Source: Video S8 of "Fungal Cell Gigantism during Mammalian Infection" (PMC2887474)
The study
The authors isolate unusually large "giant" cells of the encapsulated yeast C. neoformans from the lungs of infected mice. They defined giant cells as more than 30 µm in diameter, capsule included. They examine their structure, growth, DNA content and behaviour with host cells.

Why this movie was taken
It is one of two movies of giant cells with macrophages; three others show regular-sized yeast with macrophages. RAW264.7 mouse macrophage-like cells were mixed with giant cells at 1 macrophage to 2 yeast. Giant cells were enriched from lung extracts on 11 µm filters (over 90% giant after filtration). The main strain is H99, but the caption does not name the strain. Single greyscale panel, light microscopy, no fluorescent marker described; 20× objective, 37°C, 5% CO2. One picture every 3 min, played at 5 pictures per second (1 s of video = 15 min); the file repeats pictures, with about 174 distinct. Field 100 µm wide. No clock is visible in the first or last frame. Black arrows appear in the first frame; the paper does not say what they mark.

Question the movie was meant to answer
How do macrophages and giant yeast cells behave towards each other over time when kept together?

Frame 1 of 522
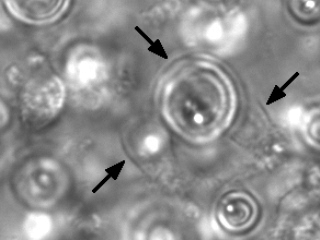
Giant *Cryptococcus* cells and macrophages have been placed together to test whether a phagocyte can deal with a yeast larger than itself. A macrophage normally engulfs a yeast by pushing actin-driven membrane around it and sealing it in a phagosome. The polysaccharide capsule hinders this by masking the cell wall, and uptake usually depends on antibody or complement; the background mentions neither. Sheer size adds a second barrier, because the macrophage has only so much membrane to spread.

The central yeast shows the problem: its thick, refractile wall encloses a body roughly 23 µm across, with dense granules or lipid-like inclusions inside. The capsule is mostly water and gives little contrast here, so the faint outer rim may be capsule or partly an optical halo, and I can't confirm the 30 µm total. Other round, walled yeasts vary in size, and one nearby is only about 13 µm across.

The granular, wall-less cell to the left, also about 13 µm, is probably a macrophage. Thin edges and granular material flank the central yeast where two arrows point, possibly spread macrophage membrane, though a capsule margin is also plausible. Contact looks likely, but the yeast is not clearly internalised. One still cannot show whether either cell is responding.

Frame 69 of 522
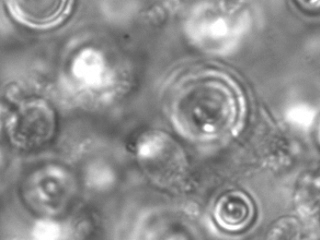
Over roughly an hour, the macrophages are active around the central giant yeast, but none engulfs it. The cell beside its lower-left flank reshapes most: its thin, spread margin holds for most of the interval, then is lost late on as the cell gathers into a compact ovoid about 20 µm long with a granular end. Such retraction supports reading that arrowed edge as macrophage membrane rather than capsule, probably as adhesions release and actomyosin contracts.

At about the same time, the giant yeast shifts by a few micrometres and its wall blurs on one side. Yeast has no motility of its own, so the retracting macrophage may have tugged or tilted it; drift and a focus change could contribute, since neighbours also shift. The granular sheet on its other flank persists, so contact there probably continues.

The granular cell farther left also crawls and changes shape, strengthening its identification as a macrophage. The giant yeast shows no bud or clear growth.

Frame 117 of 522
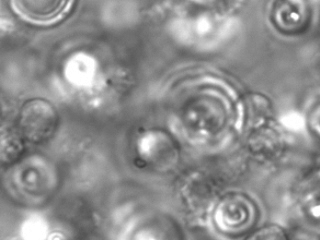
The macrophages keep gripping, releasing and regrouping around the giant yeast over about 48 minutes, without enclosing it. On its right flank, the flattened macrophage slowly advances a smooth, bulging margin pressed against the wall, probably by actin-driven spreading. Within about 8 minutes at the end, that sheet collapses into two compact bodies, one still touching the yeast. A sudden loss of adhesion and contraction fits; division is possible, but I see no clear rounded mitotic stage first.

At the lower-left flank, the ovoid separates into a smooth, refractile round body and a granular cell, which crawls to the smaller walled yeast. My earlier reading of one retracting macrophage is therefore uncertain: it may have been two overlapping cells, or one that divided. The far-left macrophage broadens to about 18 µm, then in one 3-minute step two bodies lie in its place, one smooth and round, one granular. Two outlines already overlapped there at the start of the interval, so neighbours moving apart is at least as likely as division.

The giant yeast shows no bud or clear growth.

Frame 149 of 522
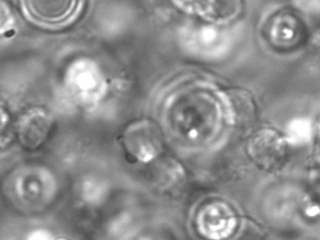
The macrophages keep working the giant yeast's surface for about half an hour without enclosing it. On its right flank, the smooth cell stays pressed to the wall, flattening along it and then swelling outward again, as expected from repeated actin-driven protrusion and contraction. Its granular partner pulls away and gathers into a separate round cell, so these two now behave independently.

The granular macrophage beside the smaller yeast abandons it, compacting and then crawling back to the round body at the giant's lower-left flank. That body loses its smooth outline and becomes angular and textured, which suggests a deformable macrophage rather than a walled yeast. Late on, a thin curved margin from another cell overlaps the smaller yeast, possibly a probing lamella, though uptake is not shown.

The giant and smaller yeasts shift a few micrometres relative to their neighbours, perhaps pushed or pulled by these cells. The giant's sharper wall and bright inclusion probably reflect tilt or focus; I see no bud or clear growth.

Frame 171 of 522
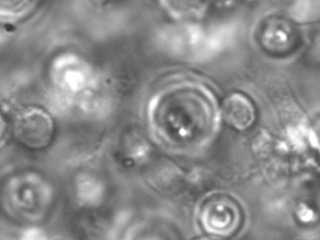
The macrophages alternate between spreading and letting go, and over about 22 minutes still none encloses the giant yeast. On its right flank, the smooth cell flattens and bulges against the wall for most of the interval, then within a few minutes rounds into a compact body about 10 µm across, with a narrow gap from the yeast. By the end it touches again, only at a small patch. Lost adhesion plus cortical actomyosin contraction would explain this; rounding before mitosis is possible, but I see no division.

Its former partner does the reverse, losing its round outline and spreading into a ruffled, granular sheet beside the bright cell farther right. The two lower-left cells also flatten into faint, thin-edged sheets, though a focus change may contribute.

The thin margin overlapping the smaller yeast persists but retreats from near its middle to its lower rim, so this macrophage keeps probing that yeast without covering it further. The giant's sharper wall probably reflects tilt or focus; no bud or growth is visible.

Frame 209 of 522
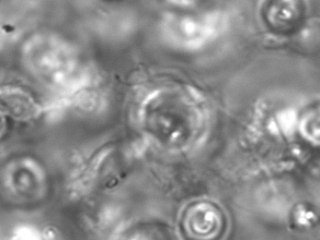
Over about 38 minutes, the macrophages move from pressing on the giant yeast's flank to crawling across it, though complete enclosure is still not shown. The rounded right-flank cell re-spreads within minutes without dividing, which weakens the premitotic idea, and its bright, folded edge slides over the yeast's outline. A second, thin-fronted macrophage then advances from the granular cells farther right and overlaps the same flank.

Both bodies then fade from that side, leaving a thin strand stretched from the yeast toward the granular cells, probably a retraction fibre. Ruffled membrane appears at the yeast's upper-left edge, so one macrophage may have crawled above or beneath it; this view cannot separate that from partial wrapping.

At the lower left, one macrophage briefly rounds up, then elongates away from the yeast. The thin edge on the smaller yeast's lower rim persists for most of the interval and is gone by the end, so that contact was also reversible. The far-left cell breaks its round shape late, extending a thin process toward a neighbour. The giant's wall looks broken up at the end, probably through overlying membrane or focus rather than damage.

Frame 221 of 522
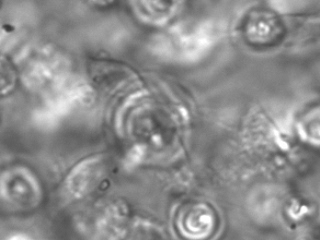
A macrophage now stretches a broad, taut sheet across the upper-left side of the giant yeast, supporting the earlier idea that one had crawled above or beneath it. Over about 12 minutes, the ruffled membrane there gives way to a pointed sheet whose sharp, curved edge crosses the yeast's outline; most of this change takes about 3 minutes. Actin-driven spreading followed by tension along the edge would explain it. A second thin edge crosses the opposite flank, but I can't tell whether it is the same cell. The concentric bands may be focus fringes, so they don't prove wrapping.

The yeast shifts about 6 µm toward the side of this sheet, while the smaller yeast below moves only about 2 µm and fixed debris stays still. The yeast farther up on the right, which the sheet does not touch, moves about 8 µm in a similar direction, so moving medium is as plausible as traction by the macrophage.

Other macrophages reshape too: the lower-left cell broadens into a smooth-edged lens, the right granular cell flattens into a triangular sheet, and the far-left cell loses its thin process. Complete engulfment is still not visible.

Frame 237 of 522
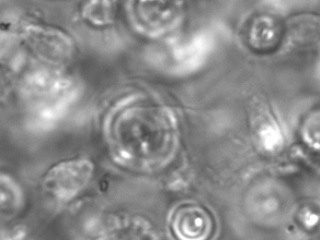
The macrophage stretched across the giant yeast's upper-left side lets go and crawls away, so that broad contact was reversible and did not become engulfment. Over about 16 minutes, its taut sheet first gathers into a smooth lens that still touches the yeast. It then detaches and travels roughly 20 µm as a compact granular oval, probably by adhesion release, actomyosin contraction and renewed crawling. The concentric bands around the yeast outlast this departure, which favours optical fringes from the wall or capsule over wrapping by that cell.

As the lens peels away, the yeast shifts about 5 µm and then stops or drifts slightly back. The yeast farther up on the right makes a similar excursion at the same time, so moving medium explains this at least as well as a last tug.

On the opposite flank, a process between the yeast and the right granular cell thins to a taut thread, while that cell contracts into a compact body with a narrow fan. The lower-left macrophage also shortens and draws away late on. The yeast shows no bud or clear damage.

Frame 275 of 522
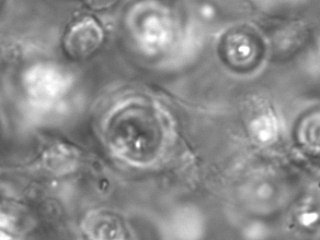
A second macrophage now spreads onto the giant yeast's lower-right flank, replacing the contact lost on the opposite side, but it doesn't enclose the yeast. Over about 38 minutes, the small granular body there fans into a triangular sheet with a taut outer edge, and its ruffled margin ends up overlapping the wall, as expected of actin-driven spreading under tension. Above it, the thin thread fades and a broader process appears from the yeast toward the right granular cell, perhaps a renewed extension.

The lower-left macrophage rounds and elongates repeatedly, briefly reaching the yeast, and ends with long thin processes. The cell that had let go crawls out of view.

Within about 7 minutes late on, the giant and several other yeasts shift by different amounts and change focus while the right granular macrophage stays nearly in place. Moving medium probably displaced loose yeasts, so their shifts cannot be read simply as pulling by macrophages. No bud or clear growth is visible.

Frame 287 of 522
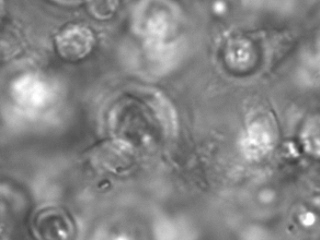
The macrophages trade places on the giant yeast again over about 12 minutes. The lower-left macrophage abandons its long outer processes and moves back roughly 15 µm to the yeast, most of it within about 3 minutes. Sudden release of its rear adhesions, letting tension pull the body forward, probably explains this better than steady crawling. It then holds a smooth dome against the flank and, by the end, overlaps the wall, without enclosing it.

On the lower-right flank, the triangular sheet loses its taut edge early, leaving faint strands and granular patches, so that contact also looks reversible. The broader process toward the right granular cell fades too. Elsewhere, a macrophage beside the yeast farther up on the right spreads a taut-edged triangular sheet and seems to touch it.

The giant yeast moves a few micrometres toward its right and then back, while the smaller yeast drifts about 15 µm away from the returning macrophage. Loose yeasts are therefore still being displaced, so I can't attribute the giant's motion to pulling. Its uneven wall may reflect tilt, focus or overlying membrane; no bud is visible.

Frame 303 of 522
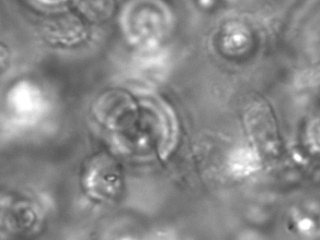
A macrophage has now spread across the giant yeast's upper-left face, while a granular body leaves its lower-left flank. Over about 16 minutes, the dome there gives way within 3 minutes to a smooth lobe arching over the yeast plus granular material below. By about 13 minutes these are two compact bodies, each roughly 13–15 µm across. They may be two overlapping cells, or one that was stretched and separated; I see no mitotic rounding first. The lobe appears too fast to be a bud, and the yeast remains unenclosed.

The lower body crawls onto a small refractile particle, which jumps 2–3 µm on contact and then lies within the cell's outline. That could be uptake, or the cell simply sitting over it.

The macrophage farther up on the right loses its taut sheet, so that contact was also brief. The round, spiky upper-left cell flattens late, and the right granular cell's elongated lobe becomes clearer, perhaps partly through focus. The smaller yeast drifts roughly 9 µm farther away and blurs, so it remains loose.

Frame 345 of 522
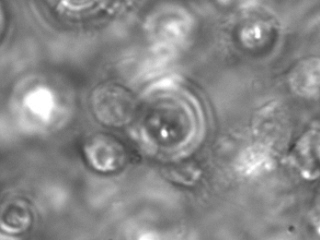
The macrophage that covered the giant yeast's upper-left face spreads further, then loses most of its contact, so this overlap also fails to become engulfment. Over about 42 minutes, its smooth lobe first thins into a broad sheet along that side, gathers back into a lobe, and ends as a granular sphere about 14 µm across beside the yeast. Adhesion loss and cortical contraction probably explain this; premitotic rounding is possible, but no division is seen. With the sheet gone, the yeast's rings look more complete, suggesting that overlying membrane had partly interrupted its outline.

The giant yeast itself helps to undo the contact: late on it moves away from this macrophage and ends about 8 µm farther to its right, while the macrophage stays nearly in place. The yeast farther up on the right shifts about 5 µm the same way, so moving medium or a shared attachment is as plausible as pulling.

The lower macrophage crawls away, flattens, then rounds and returns. The refractile particle ends up outside it, so the earlier overlap was not stable uptake. From midway, a thin macrophage sheet reappears at the lower-right flank and contracts into a wrinkled body. Near the upper edge of the field, the spiky macrophage moves onto the rim of a second large, ringed yeast, again only overlapping it. I see no bud.

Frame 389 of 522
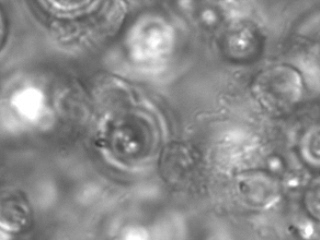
Two macrophages that had rounded up beside the giant yeast spread again over about 44 minutes, and the upper one re-covers its upper-left face without enclosing it. That sphere sharpens an edge across the wall, becomes a smooth dome, then flattens along the yeast's outer ring. With no division seen, it was probably detached or contracted rather than premitotic. The lower-left macrophage loosens into a thin, granular sheet and crawls toward the far-left bright cell.

As these cells spread, the giant yeast moves roughly 12 µm toward them, mostly within about 15 minutes, and its inclusions change pattern, so it may have rolled or tilted. Neighbouring yeasts drift only 4–6 µm in a similar direction, so macrophage traction may add to general displacement. The refractile particle follows the yeast and ends against its left wall, perhaps stuck to capsule or carried by membrane.

The lower-right macrophage spreads, rounds into a smooth ovoid and flattens again, keeping contact at the yeast's flank. No bud is visible.

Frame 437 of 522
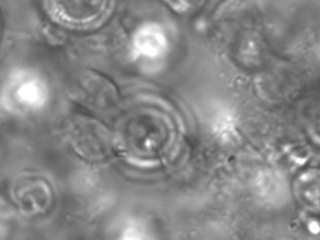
The macrophages converge on the giant yeast again from both sides over about 48 minutes, but still don't close around it. The lower-left macrophage reverses its earlier retreat: within about 16 minutes its thin sheet gathers into a granular ovoid and crawls back to the yeast. It later stretches a taut edge against the wall, then contracts into a compact oval there. The upper macrophage narrows to a small dome, spreads broadly, then slips mostly off the yeast as a sharp-edged sheet, consistent with cycles of actin protrusion and contraction.

On the lower-right flank, the ovoid flattens and repeatedly pushes a lobe across the wall, ending as a small lens over the rings.

The yeast shifts back and forth by several micrometres, while the refractile particle drifts more steadily, so it is probably not rigidly stuck to the capsule as I suggested; rolling of the yeast is an alternative. Late on, a granular sheet flanks the upper-right yeast, perhaps another macrophage spreading. No bud is visible.

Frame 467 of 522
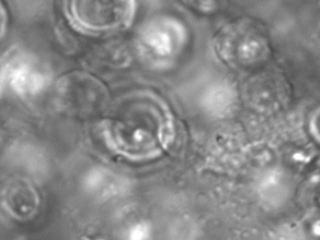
The macrophage at the giant yeast's lower-left flank moves from pressing on the wall to spreading over it, but enclosure is still not shown. Over about 30 minutes it tightens into a smooth, bright oval, loses contrast, and narrows to a lens overlapping the left wall. By the end its outline can't be separated from the yeast's, whose rings look interrupted there. A thin, actin-driven sheet over or under the yeast would explain this, though tilt or focus may contribute. The upper macrophage gathers into a dome about 15 µm across, still touching the yeast, while the lower-right cell thins, then shows a sharp-edged lens over the rings again.

The yeast farther up on the right, only about 13 µm across, meets a different response: granular membrane spreads over it, then draws into a rounded outline roughly 18 µm across with the yeast inside. This could be uptake, or a macrophage lying over or under the yeast, which one plane cannot separate.

Late on, the giant yeast shifts about 3 µm toward the left-side macrophages, while the large yeast at the field's upper edge drifts about 6 µm the other way. Uniform flow can't explain both, so local pulling remains possible.

Farther right, a granular cell rounds up, briefly overlaps a dark particle, then flattens without keeping it. No bud is visible.

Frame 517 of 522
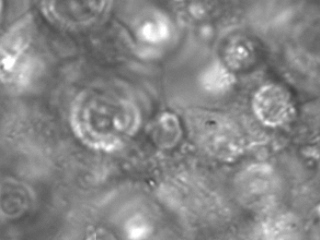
The giant yeast comes partly free of its macrophages, so nearly nine hours of contact approach their end without visible engulfment. Over about 50 minutes, the lower-left macrophage reappears as a lens beside the wall, then disappears as the yeast's rings become complete again, so the spreading I suspected there was transient. The upper macrophage's dome flattens and fades too, though thin membrane could remain unseen.

The lower-right macrophage first draws a thin margin along the yeast's lower right rim, then gathers into a compact body about 10 µm across. The yeast shifts 6–7 µm away from it within about 12 minutes, yet the cell goes on touching and overlapping the wall. A narrow gap opens only in the last few minutes, suggesting that its adhesion finally gave way. A second granular margin, below the yeast, shows briefly and fades by the end. The large yeast at the field's upper edge moves earlier, and the refractile particle travels the opposite way, so uniform flow is unlikely.

Farther up on the right, the macrophage outline around the smaller yeast thins and is lost, which makes stable uptake unlikely. Its granular neighbour rounds into a sharp sphere, while another cell spreads a taut-edged sheet; no division is seen. The giant yeast shows no bud, and its changed inclusions and beaded wall probably reflect rolling or focus.

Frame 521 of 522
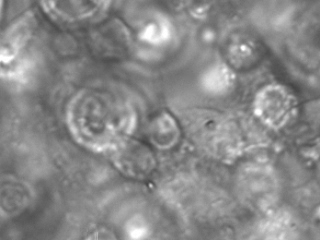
A macrophage shows against the giant yeast's lower-right wall again, so the partial freedom I described was incomplete or very brief. Within a single 3-minute step, a granular body about 13 µm across, with a sharp, smooth outer edge, regathers where a fainter margin had shown and faded less than a quarter of an hour earlier. It was probably the same thinly spread macrophage, pulled together by actomyosin contraction. Other outlines sharpen at the same moment, including a cell above the yeast, so a focus change may have helped reveal it.

The compact macrophage left behind earlier becomes more pointed and stays separated by a narrow gap, while the yeast moves only about 1–2 µm farther away. Its inclusions change pattern, consistent with slight rolling or focus, and no bud is visible.

Across nearly nine hours, macrophages repeatedly touched, spread over and left this yeast without visible engulfment. This matches infected mouse lungs, where titan cells were often surrounded by immune cells but never seen inside them [PMC2887476]. Its size probably limits uptake, with capsule masking a likely contributor, but this movie alone can't separate the two.

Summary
Macrophages explored the giant yeast by spreading thin sheets, probably actin-driven, then contracting and letting go. Engulfment requires membrane to close all around the target, and I never saw this for the giant yeast over about 8.7 hours (frame number is roughly minutes).

- 0–2 h 50 min: macrophages pressed, released and regrouped on its flanks, one rounding beside it by 2 h 50 min.
- About 3 h 30–4 h: one or more crossed its outline. A taut sheet covered its upper-left side near 3 h 41 min and had left by 3 h 57 min.
- 4 h 35 min–7 h 50 min: contact moved between flanks. Overlap of the upper-left face appeared near 5 h, rounded away by 5 h 45 min and returned by about 6 h 30 min.
- 7 h 50–8 h 41 min: coverage faded and the yeast shifted partly free. One macrophage lost contact only near 8 h 37 min, and another lay against the lower-right wall at the end.

The yeast showed no bud or clear growth; its bright wall ring measured about 22–24 µm early and about 19–20 µm late, a difference that focus could produce. Overlap in one focal plane could be crawling over, crawling under or partial wrapping.

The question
Macrophages touched the giant yeast repeatedly and reversibly, without visible engulfment; the yeast showed no active response and probably moved passively. The movie answers the question partly. Frame 171 shows a macrophage rounded at the wall, frames 221 and 237 a broad contact made and lost, frames 303 to 389 another cycle, and frames 517 and 521 separation and contact at the end. It clearly shows contact without lasting uptake for one central yeast. This agrees with infected mouse lungs, where titan cells were often surrounded by host cells but complete phagocytosis was not observed [PMC2887476]. The movie cannot show whether size, capsule or missing opsonins prevents uptake, whether hidden membrane partly wrapped the yeast, or whether either cell was harmed. The 30 µm total diameter cannot be confirmed because the capsule edge is unclear.

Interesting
1. Smaller yeasts, about 13 µm across, were touched and left too. A thin edge lay over the one below the giant from about 2 h 27 min to 3 h 18 min and was gone by 3 h 27 min. Another, farther up on the right, lay inside a macrophage-like outline roughly 18 µm across from about 7 h 40 min to 8 h, which was lost by the end. Size may therefore not be the only barrier, though macrophages came closer to surrounding the smaller target. Confidence is low: one plane cannot separate uptake from overlap. Compare size-matched beads, acapsular yeast and antibody-coated yeast.

2. The giant yeast often moved with its neighbours, but not always. Around frames 210 to 237 the yeast above it, to the right, made similar shifts of several micrometres, which points to moving medium. Between frames 275 and 521 the giant shifted about 12 µm net, while that neighbour ended almost where it began. Macrophages may pull or roll yeasts they cannot swallow. Confidence is moderate for unequal movement, low for pulling. Track yeasts with and without macrophages, add a myosin II inhibitor, and image labelled membrane in 3D.

3. The yeast neither budded nor clearly enlarged in 8.7 hours, although companion movies of this study are captioned as giant cells budding in vitro. It may be arrested, slow-dividing or dead. Confidence is high that no bud is visible, low about the cause. Image it with and without macrophages, using viability and DNA dyes, then test regrowth.

